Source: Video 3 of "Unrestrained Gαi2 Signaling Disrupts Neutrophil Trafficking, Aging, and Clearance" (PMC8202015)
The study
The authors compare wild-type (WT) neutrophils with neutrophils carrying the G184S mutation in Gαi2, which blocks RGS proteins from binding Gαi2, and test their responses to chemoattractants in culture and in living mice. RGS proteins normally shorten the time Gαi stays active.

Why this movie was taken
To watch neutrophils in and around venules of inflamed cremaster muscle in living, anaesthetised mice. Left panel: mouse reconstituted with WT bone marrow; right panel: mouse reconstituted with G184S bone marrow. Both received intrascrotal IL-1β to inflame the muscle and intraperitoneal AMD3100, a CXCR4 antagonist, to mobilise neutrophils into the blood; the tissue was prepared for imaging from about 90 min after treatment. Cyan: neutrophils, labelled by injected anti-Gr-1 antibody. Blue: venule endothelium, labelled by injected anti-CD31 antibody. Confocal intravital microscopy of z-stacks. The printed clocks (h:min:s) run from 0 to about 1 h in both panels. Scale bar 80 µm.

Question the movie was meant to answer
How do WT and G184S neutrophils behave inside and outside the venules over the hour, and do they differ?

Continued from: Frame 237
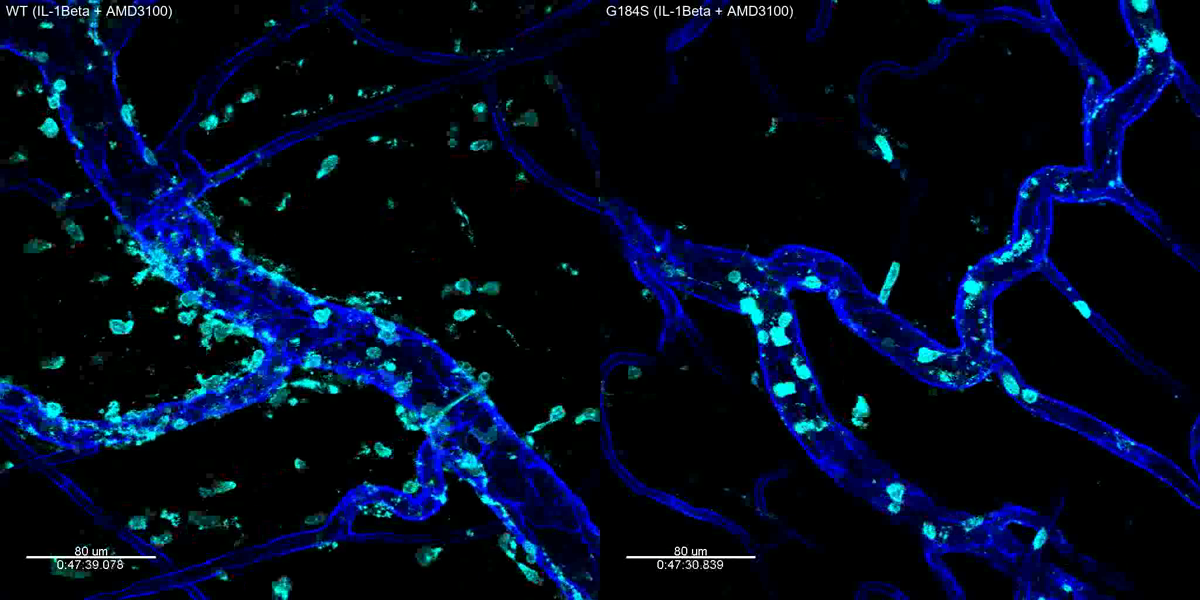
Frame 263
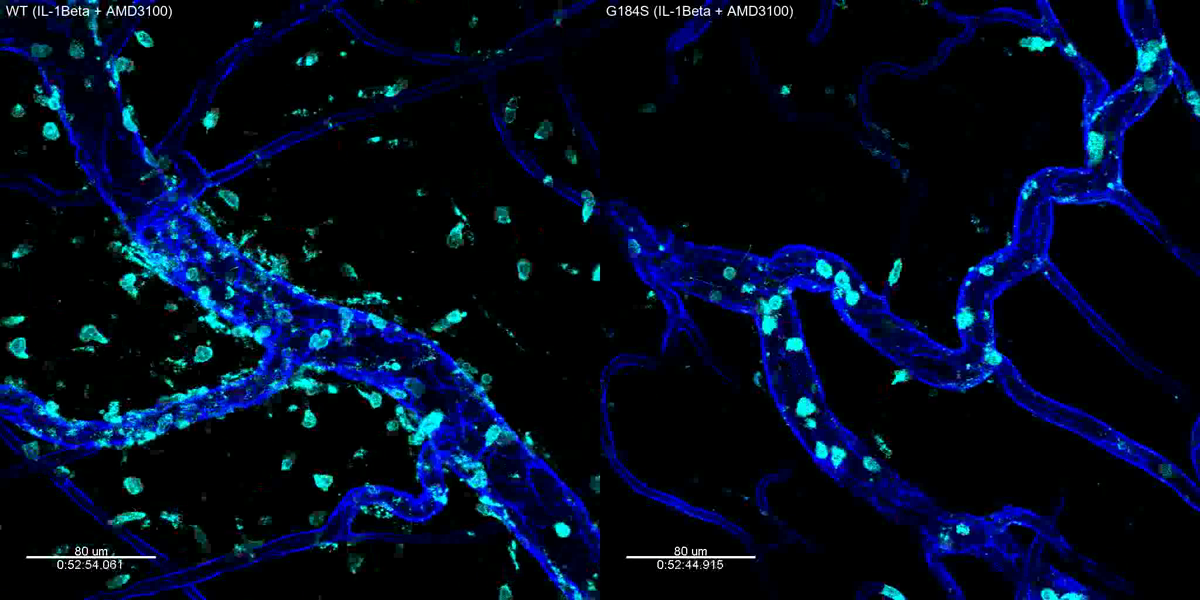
WT neutrophils make another wave of releases from the perivascular sheath. In the angle between main venule and side branch, wall-hugging cells bulge out by about 48.5 min, and two are free in the tissue within another minute; a third leaves the side branch's lower face near 52 min. Yet feathery Gr-1 clumps on the same walls keep their shape throughout, so some label that looks like staged cells may be remnants or phagocytes carrying antibody. A strand stretched across the WT venule shortens between 49 and 51 min into a compact cell at the lower side-branch mouth, probably rear retraction.

The G184S cell in the capillary beside the loop stays lodged near its mouth for the whole interval and begins to move up the tube only at about 52:30, away from the loop. The fast elongated mutant cell follows the bend of another stretch of the same faint capillary network and leaves view by about 49 min.

A free mutant cell, probably the one that left the loop at 45 min, wanders beside the descending branch, then turns back and by 52:30 presses against the loop's lower wall from outside. So this escaped cell does not simply disperse. Luminal mutant cells spread out and regroup in the upper loop, again reversibly.

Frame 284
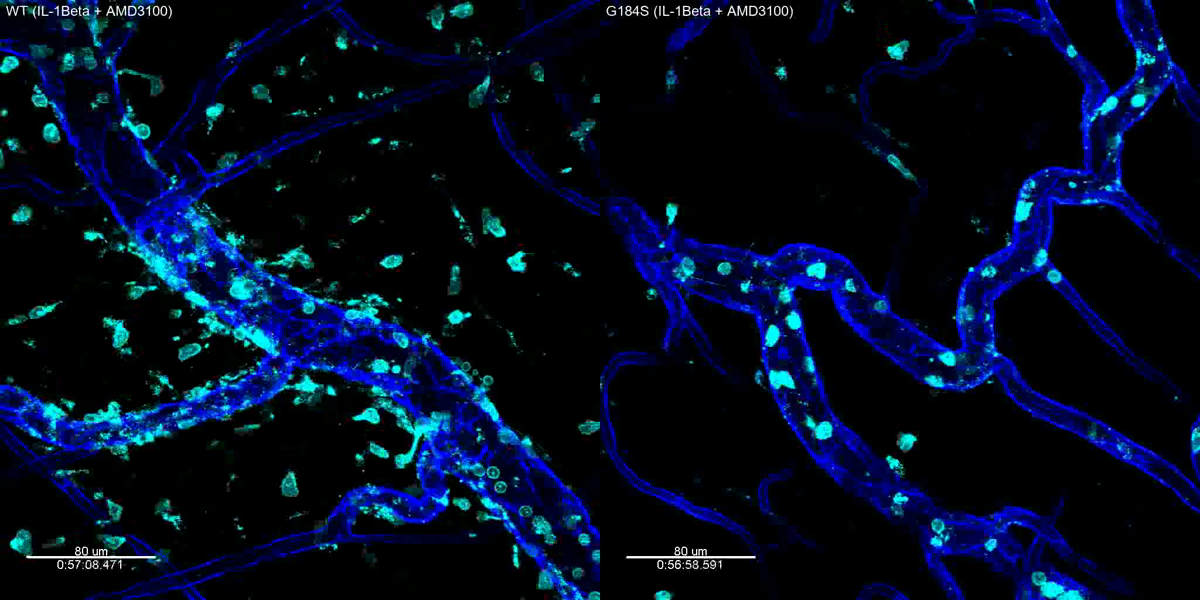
G184S neutrophils still come out, and some return to walls from outside. The cell pressed on the loop's lower wall flattens there for about a minute, lets go at about 54 min and drifts roughly 30 µm back toward the descending branch. At the left-hand venule's upper edge, another emerges at about 55:45 within one image step, elongates outward and lies some 15 to 20 µm from the wall by 57 min, another quick exit. The elongated mutant cell beside the loop moves up its capillary, rounds where the tube bends sharply for over a minute, then stretches again beyond the bend. The group in the descending branch spreads into spaced cells, again a reversible contact.

In WT, detachment can stall too. From about 53 min a cell at the lower side-branch mouth extends into the tissue, but its rounded body stays tied to the wall by a thin stalk about 20 µm long at 57 min. A cell beside the main wall moves about 28 µm into the angle with the side branch, while its neighbour barely shifts. Wall-associated Gr-1 label thickens nearby, probably newly staged cells, and a bright luminal clump builds near the junction from about 54 min, so lasting clusters are not peculiar to the mutant. Rows of ring-like cells cross the lower venule in several separate images, suggesting continued rolling recruitment.

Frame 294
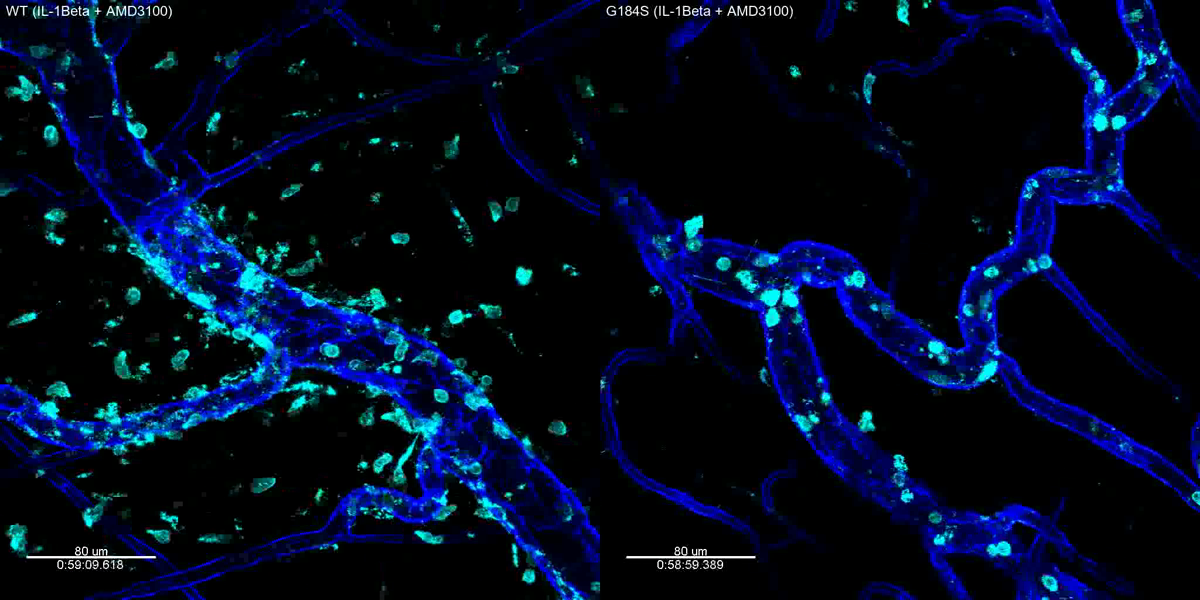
G184S neutrophils in the descending branch gather by crawling. Over 2 min, one works about 40 µm up the wall while two near the upper junction shift only about 15 µm; they end as a tight group at the junction. Lower down, another pair barely moves. Different speeds in one vessel argue for integrin-dependent crawling rather than passive flow, which probably keeps mutant cells searching the lumen.

Outside, the mutant cell that had come clear of the left-hand venule turns round, moves along above the wall and by 59:00 rests against it again. Another travels roughly 27 µm toward the descending branch. Both suggest perivascular retention, though so few tracks cannot prove impaired directional sensing. The elongated cell covers about 50 µm along the faint capillary's curve, as expected of a neutrophil still inside it.

In WT, the ring-like cells clear from the lower venule by the next image, fitting transient rolling. The WT cell at the lower side-branch mouth remains tied to the wall by its stalk, while interstitial and perivascular cells remain abundant. After an hour, the mutant still has far fewer cells outside, despite preserved motility.

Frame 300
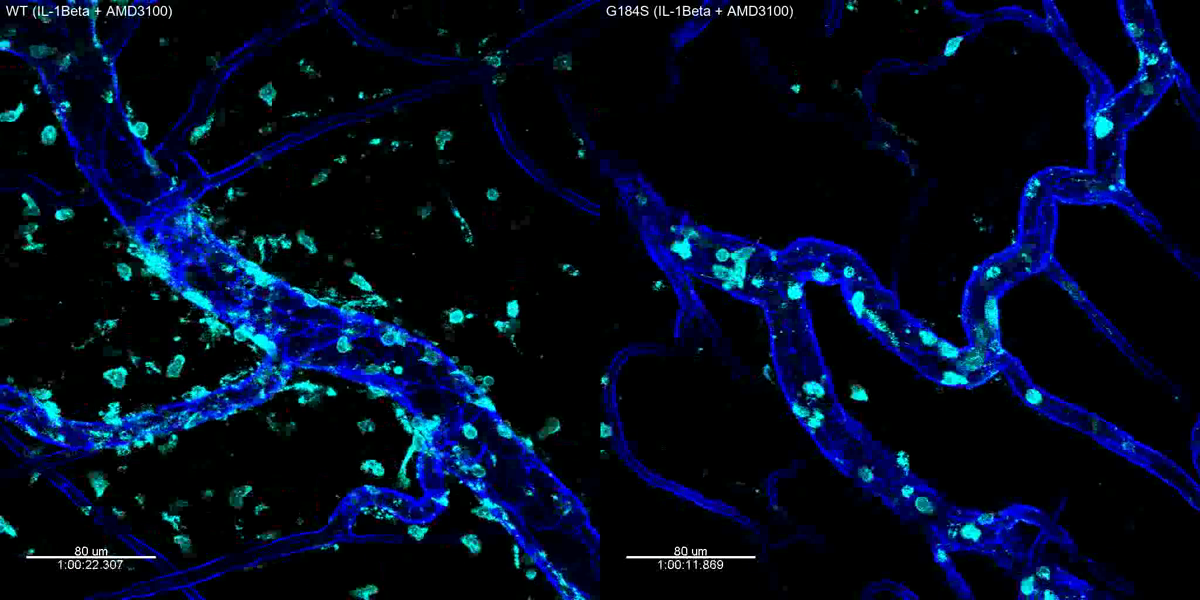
G184S neutrophils leave the junction they had just filled, travelling along the lumen rather than out through its wall. The tight group atop the descending branch merges by about 59:23, then shifts roughly 30 µm into the left-hand venule and loosens by 1:00:11. This again shows reversible adhesion and probably continued crawling. Stretched, striped labels appear in the loop and right-hand venule in the last view, as they have at intervals before, probably cells rolling past during the z-scan, so mutant luminal traffic mixes slow and fast cells.

The mutant cell that left the left-hand venule and came back now moves within its outline by 59:23, trailing a thin point across the wall for another half minute. It appears to have re-entered within about 4 min of coming out, but sliding over the vessel is possible. The elongated cell covers about 60 µm along its capillary in 72 s, too fast for ordinary crawling, so flow probably pushes it inside.

WT interstitial cells keep moving while wall clusters and the tethered cell persist. The genotype difference has widened: WT shows about half as many labelled objects again outside vessels as in the first 12 min, whereas G184S has hardly more than at the start.

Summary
IL-1β-activated venules capture blood neutrophils, which roll, adhere, crawl, cross the wall and enter tissue. Gαi2 relays chemoattractant signals, and RGS proteins normally keep them brief. At clock zero, at least 90 min into inflammation, WT neutrophils already fill the interstitium and line the venules, while most G184S cells are intravascular. WT cells leave the perivascular sheath at about 10–14, 23, 39–41 and 48–52 min, and labelled objects outside WT vessels rise from about 24 to 37. Rows of ring-like luminal cells, each lasting one image, are probably rolling.

G184S cells outside stay at about 4–6 objects. Inside, mutant groups usually loosen within minutes, though one mass at a venular junction lasts from about 38 to 45 min, and luminal label falls by about a third. Some mutant cells exit within 1–2 min (about 30 and 45 min), and two more emerge at about 40 and 56 min but return to the vessel outline within minutes. Two others that looked like slow or fast escapers travel inside capillaries. Free mutant cells move at about 12 µm/min. Prolonged Gαi2 signalling therefore probably makes net exit inefficient while leaving the migration machinery working.

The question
The movie answers partly. The populations clearly differ: WT has many interstitial and perivascular neutrophils throughout and gains more, whereas G184S has few outside and gains almost none. Both genotypes roll, crowd, crawl and detach, and the mutant is neither immobile nor unable to exit. The cause remains open. The difference largely predates recording, endothelial crossing is unresolved, and one field per genotype has different vessel calibre and perhaps different flow, inflammation or neutrophil supply. Rare starting of the crossing, return after exit, or both could limit mutant numbers; this is a guess. Fading label or changing focus may add to the mutant luminal decline.

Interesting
1. G184S rollers leave tightly overlapped rings, WT rollers widely spaced ones, so mutant cells may roll more slowly before packing at junctions and crawling apart. Partly activated β2 integrins support slow rolling (PMC8417109), but lower flow would do the same, and WT cells also clump. Moderate confidence in the pattern, low in its cause. Test with flow beads, integrin blockade and mixed WT/G184S chimeras sharing the same venules.

2. WT neutrophils seem to pause in the perivascular sheath and leave in waves, and one stays tied to the wall by a stalk from about 55 min to the end, suggesting a second checkpoint beyond endothelium. Moderate confidence; feathery, fixed Gr-1 clumps may be remnants or antibody-laden phagocytes. Test with genetically labelled neutrophils plus pericyte and basement-membrane markers.

3. Three G184S cells move from outside a venule to within its outline, tails trailing outside (about 28.5–29.5, 41.5–42 and 59–60 min). Weakened directional cues can do this: blocking CXCL1 sends over a quarter of sub-endothelial neutrophils back to the blood (PMC6303217). Low to moderate confidence: crawling over the vessel could mimic re-entry in projection. Test by photoconverting interstitial cells and following them in fast, junction-labelled three-dimensional imaging.

